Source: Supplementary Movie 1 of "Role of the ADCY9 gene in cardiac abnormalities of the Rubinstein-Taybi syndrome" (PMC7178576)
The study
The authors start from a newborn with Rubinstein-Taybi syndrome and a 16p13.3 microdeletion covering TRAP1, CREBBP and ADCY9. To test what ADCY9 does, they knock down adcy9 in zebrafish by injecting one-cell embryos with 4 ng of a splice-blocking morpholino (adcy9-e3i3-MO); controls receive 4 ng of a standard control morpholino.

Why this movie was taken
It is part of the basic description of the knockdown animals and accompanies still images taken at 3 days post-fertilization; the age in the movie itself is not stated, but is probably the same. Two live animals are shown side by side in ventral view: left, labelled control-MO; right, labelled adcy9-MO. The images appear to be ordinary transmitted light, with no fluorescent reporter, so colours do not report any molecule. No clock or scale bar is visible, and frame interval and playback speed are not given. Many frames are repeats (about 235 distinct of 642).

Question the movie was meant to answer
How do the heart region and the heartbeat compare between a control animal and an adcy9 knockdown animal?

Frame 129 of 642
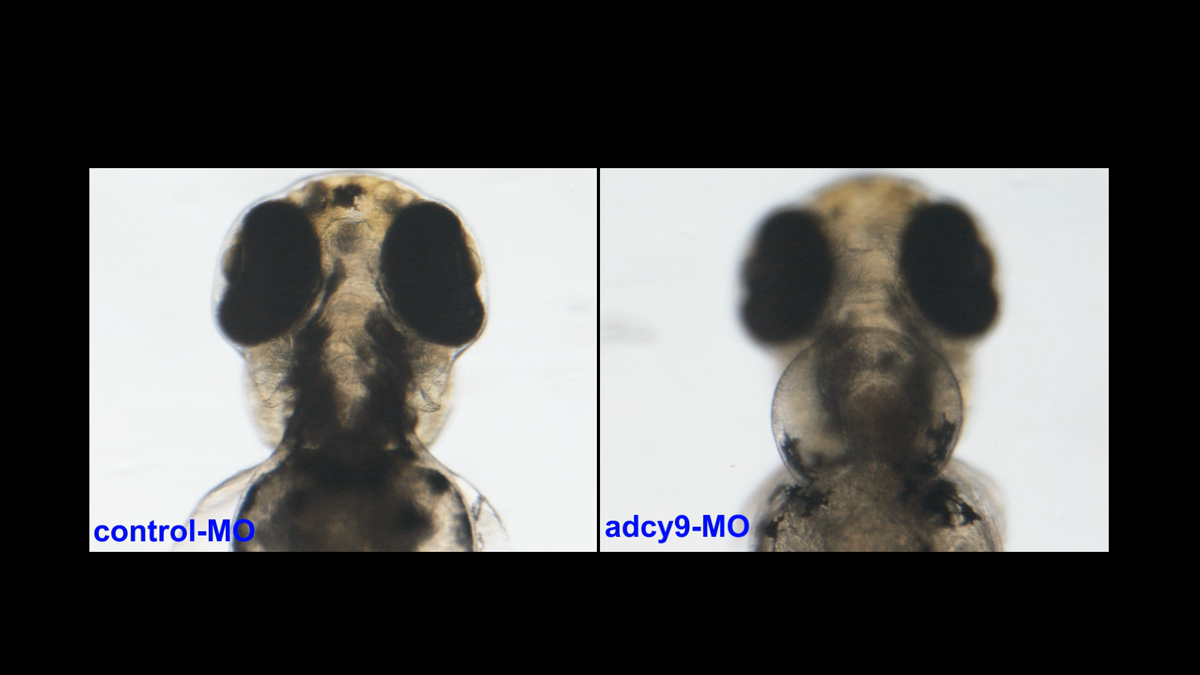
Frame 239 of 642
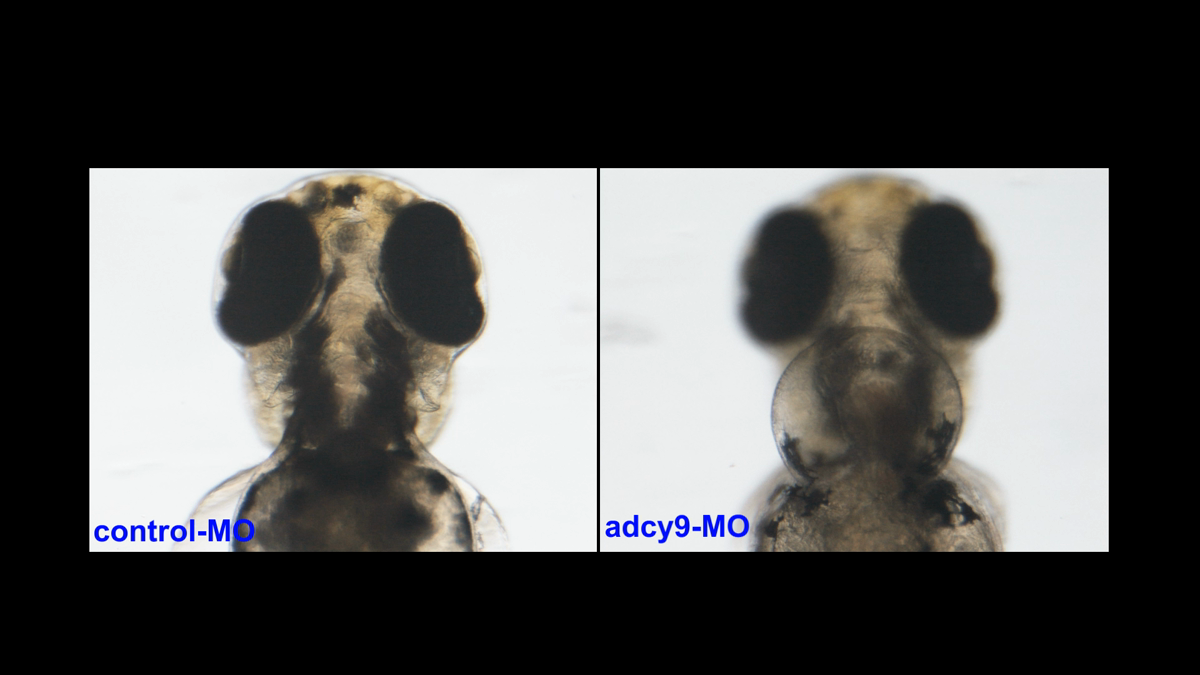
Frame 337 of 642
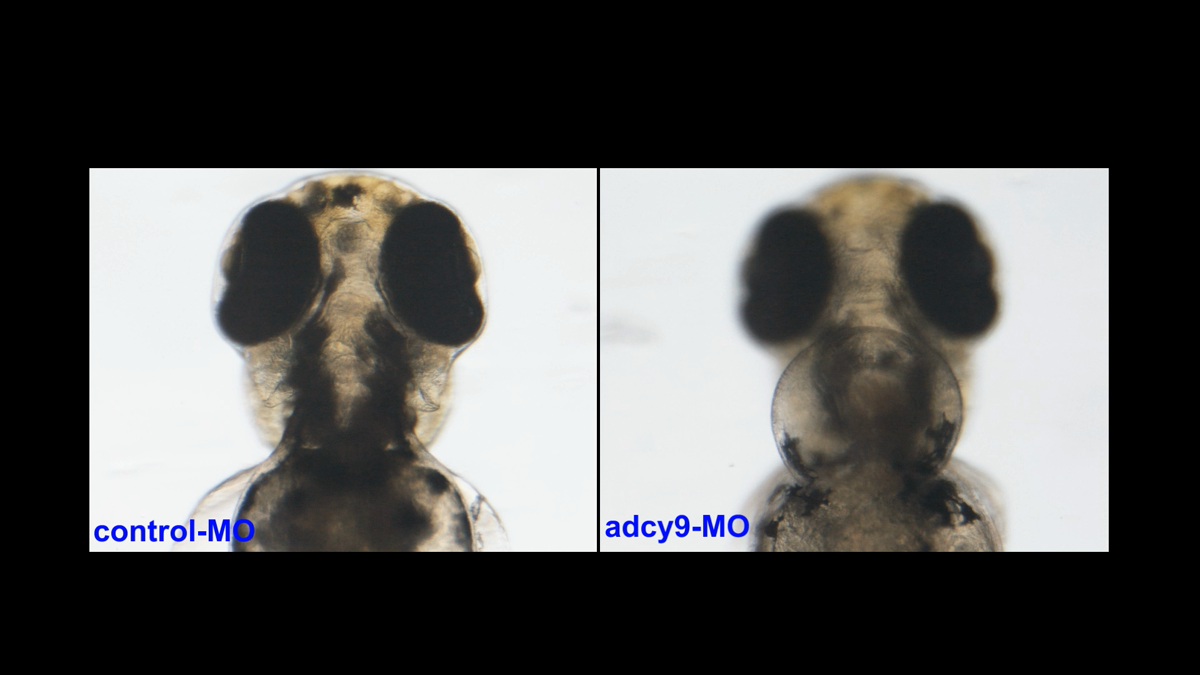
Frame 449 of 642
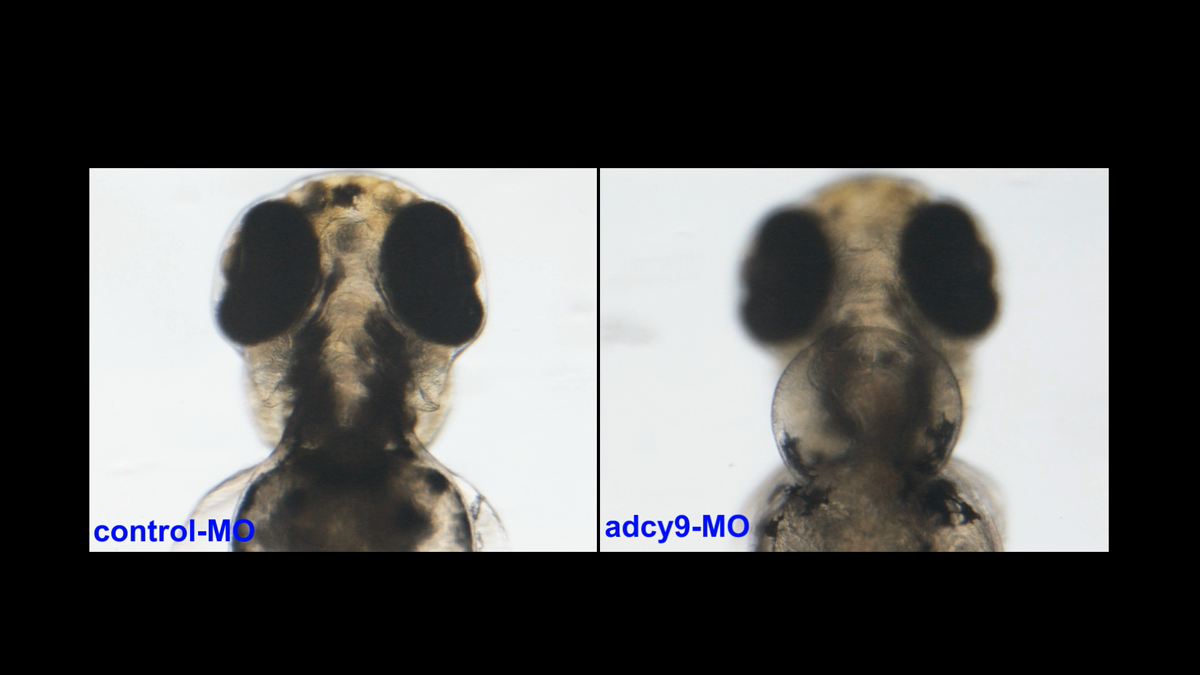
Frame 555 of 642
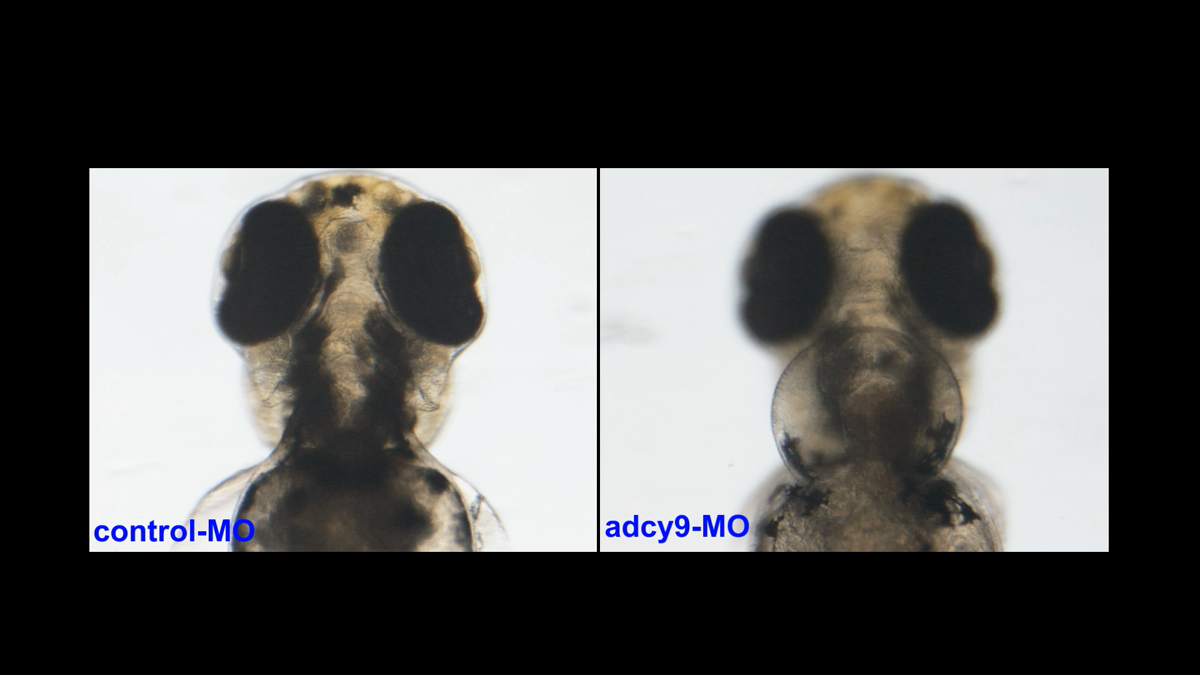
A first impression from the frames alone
A brown patch returns over the yolk as the probable atrium contracts, and lingers into early refilling. Frames show: when the central chamber pales and its yolk-side end narrows (frames 37, 165, 403, 641), brown colour appears over the front yolk. It is still there as the rear of the heart widens again (frames 55, 74, 421, 439) and is weak once the chamber is full (frames 129, 385, 555). Inference: the persistence adds a reading besides backflow. Venous blood may keep arriving and pool at the inflow while the atrium is closed, then enter as it relaxes. Backflow would waste stroke and raise venous pressure, which could feed the oedema; pooling would be ordinary venous return. Displaced or tilted tissue could also shift the colour.

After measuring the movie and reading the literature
Yolk front darkens with each heartbeat
In one filmed adcy9-knockdown fish, the front of the yolk at the heart's entrance darkens as the probable atrium contracts and clears as it refills; the single readable control also darkens there, so this cannot be called a knockdown defect, and whether blood flows backward or waits was not tested.

Two tests needed to explain this event could not be run: the direction of red cells at the heart's entrance, and a ventral control in which the entrance is visible. Local motion of the yolk edge in the lateral movie also went unmeasured.

What is seen is solid. In the main movie's one morphant, 178 images were sorted by beat phase. A patch over the front yolk darkens from 0.343 to 0.383, against scatter of 0.003, while neighbours change by 0.003. It begins as the rear of the probable atrium empties, peaks after the rear begins to refill, and fades as the middle refills. The reader's timing therefore holds. The brown tint is weak and does not prove blood.

Movement is the main rival. Yolk texture shifts by 1-2.5 px. In the patch and at its border the shift is forward, which would lighten rather than darken them, so simple displacement does not account for the patch. Stretch, tilt or an overlapping atrium could still contribute.

The lateral movie repeats the event: the morphant's yolk edge darkens as the mid-atrium empties, r = -0.96. That makes 2 of 2 morphant panels, perhaps of one fish. In 1 of 1 readable control panel the inlet edge darkens too, r = -0.80. About 4 px of edge motion could mimic all of the control change and much of the morphant one. The control thus blocks a knockdown-specific claim, without proving that the event is normal.

I favour blood accumulating at the venous entrance during contraction and entering on relaxation, at about 0.65. Several results cut the other way or limit it. No front travels from the heart, giving backflow no support. Darkening does not grow during rest, against steady pooling alone. The chamber's summed density was still above rest when the patch began, so transfer of volume is not shown. The posterior region of the lateral atrium first lightens, although a dark ball appears to remain in the images. Images mostly step about a quarter of a beat, so forward time is assumed from normal inlet-first contraction. Pooling and backflow are not separated, and any link to oedema is untested.

The paper reports atrial stagnation, congestion and oedema, but not this inlet cycle, in Fig. 1 or the text read. Reversing flow is known in young hearts, and sinus venosus backflow in adult nr2f1a mutants but not wild types. Interest is low until labelled red cells are followed at high speed in both groups.

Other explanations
1. Moving, stretching or tilting yolk, or rear atrium overlapping it: 0.25. For: texture moves with the beat; weak colour; lateral edges sensitive to shift. Against: measured forward shift in the ventral patch predicts the wrong sign, neighbours stay flat.
2. Knockdown-specific backflow feeding oedema: 0.08. For: timing with rear emptying; oedema present; wild-type adults show no retrograde flow into the sinus venosus. Against: 1 of 1 readable control darkens too; no cells resolved, no heart-first front, no pressure or rescue data.
3. Exposure or repeated frames: 0.02. Against: head-normalised, duplicates removed, flat neighbours.

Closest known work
PMC7178576 (source, opened): same movies; atrial stagnation reported, the inlet cycle not.
PMC2773122 (opened, passages): nearest for young hearts. Same: reversing flow is ordinary in wild-type zebrafish before valves form. Differs: strongest at the atrioventricular canal, measured from blood cells; inlet flow not found in the passages returned.
PMC10485058 (opened, passages): nearest for site. Same: backflow into the sinus venosus. Differs: adult nr2f1a mutants lacking atria, by echocardiography, and never in wild types, which does not support ordinary backflow at that age.
Left as new: only a phase-resolved description of inlet darkening in these clips. Eight flow or congestion searches and one adcy9 search gave no closer match.

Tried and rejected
- Direction from a travelling front: none seen.
- Chamber-to-yolk volume budget: chamber still above rest when the patch starts; later sums are similar in size (-140 against +130), but uncalibrated and overlapping, so no volume claim.
- Absence in control: rejected, similar change in 1 of 1 readable control panel, itself open to motion.
- Heart rate and beat count: not claimed, sampling is stroboscopic.
- My first draft said the measured shifts reproduce about a fifth of the patch; corrected, because forward shift predicts lightening and the one-fifth figure was for 4 px backward.

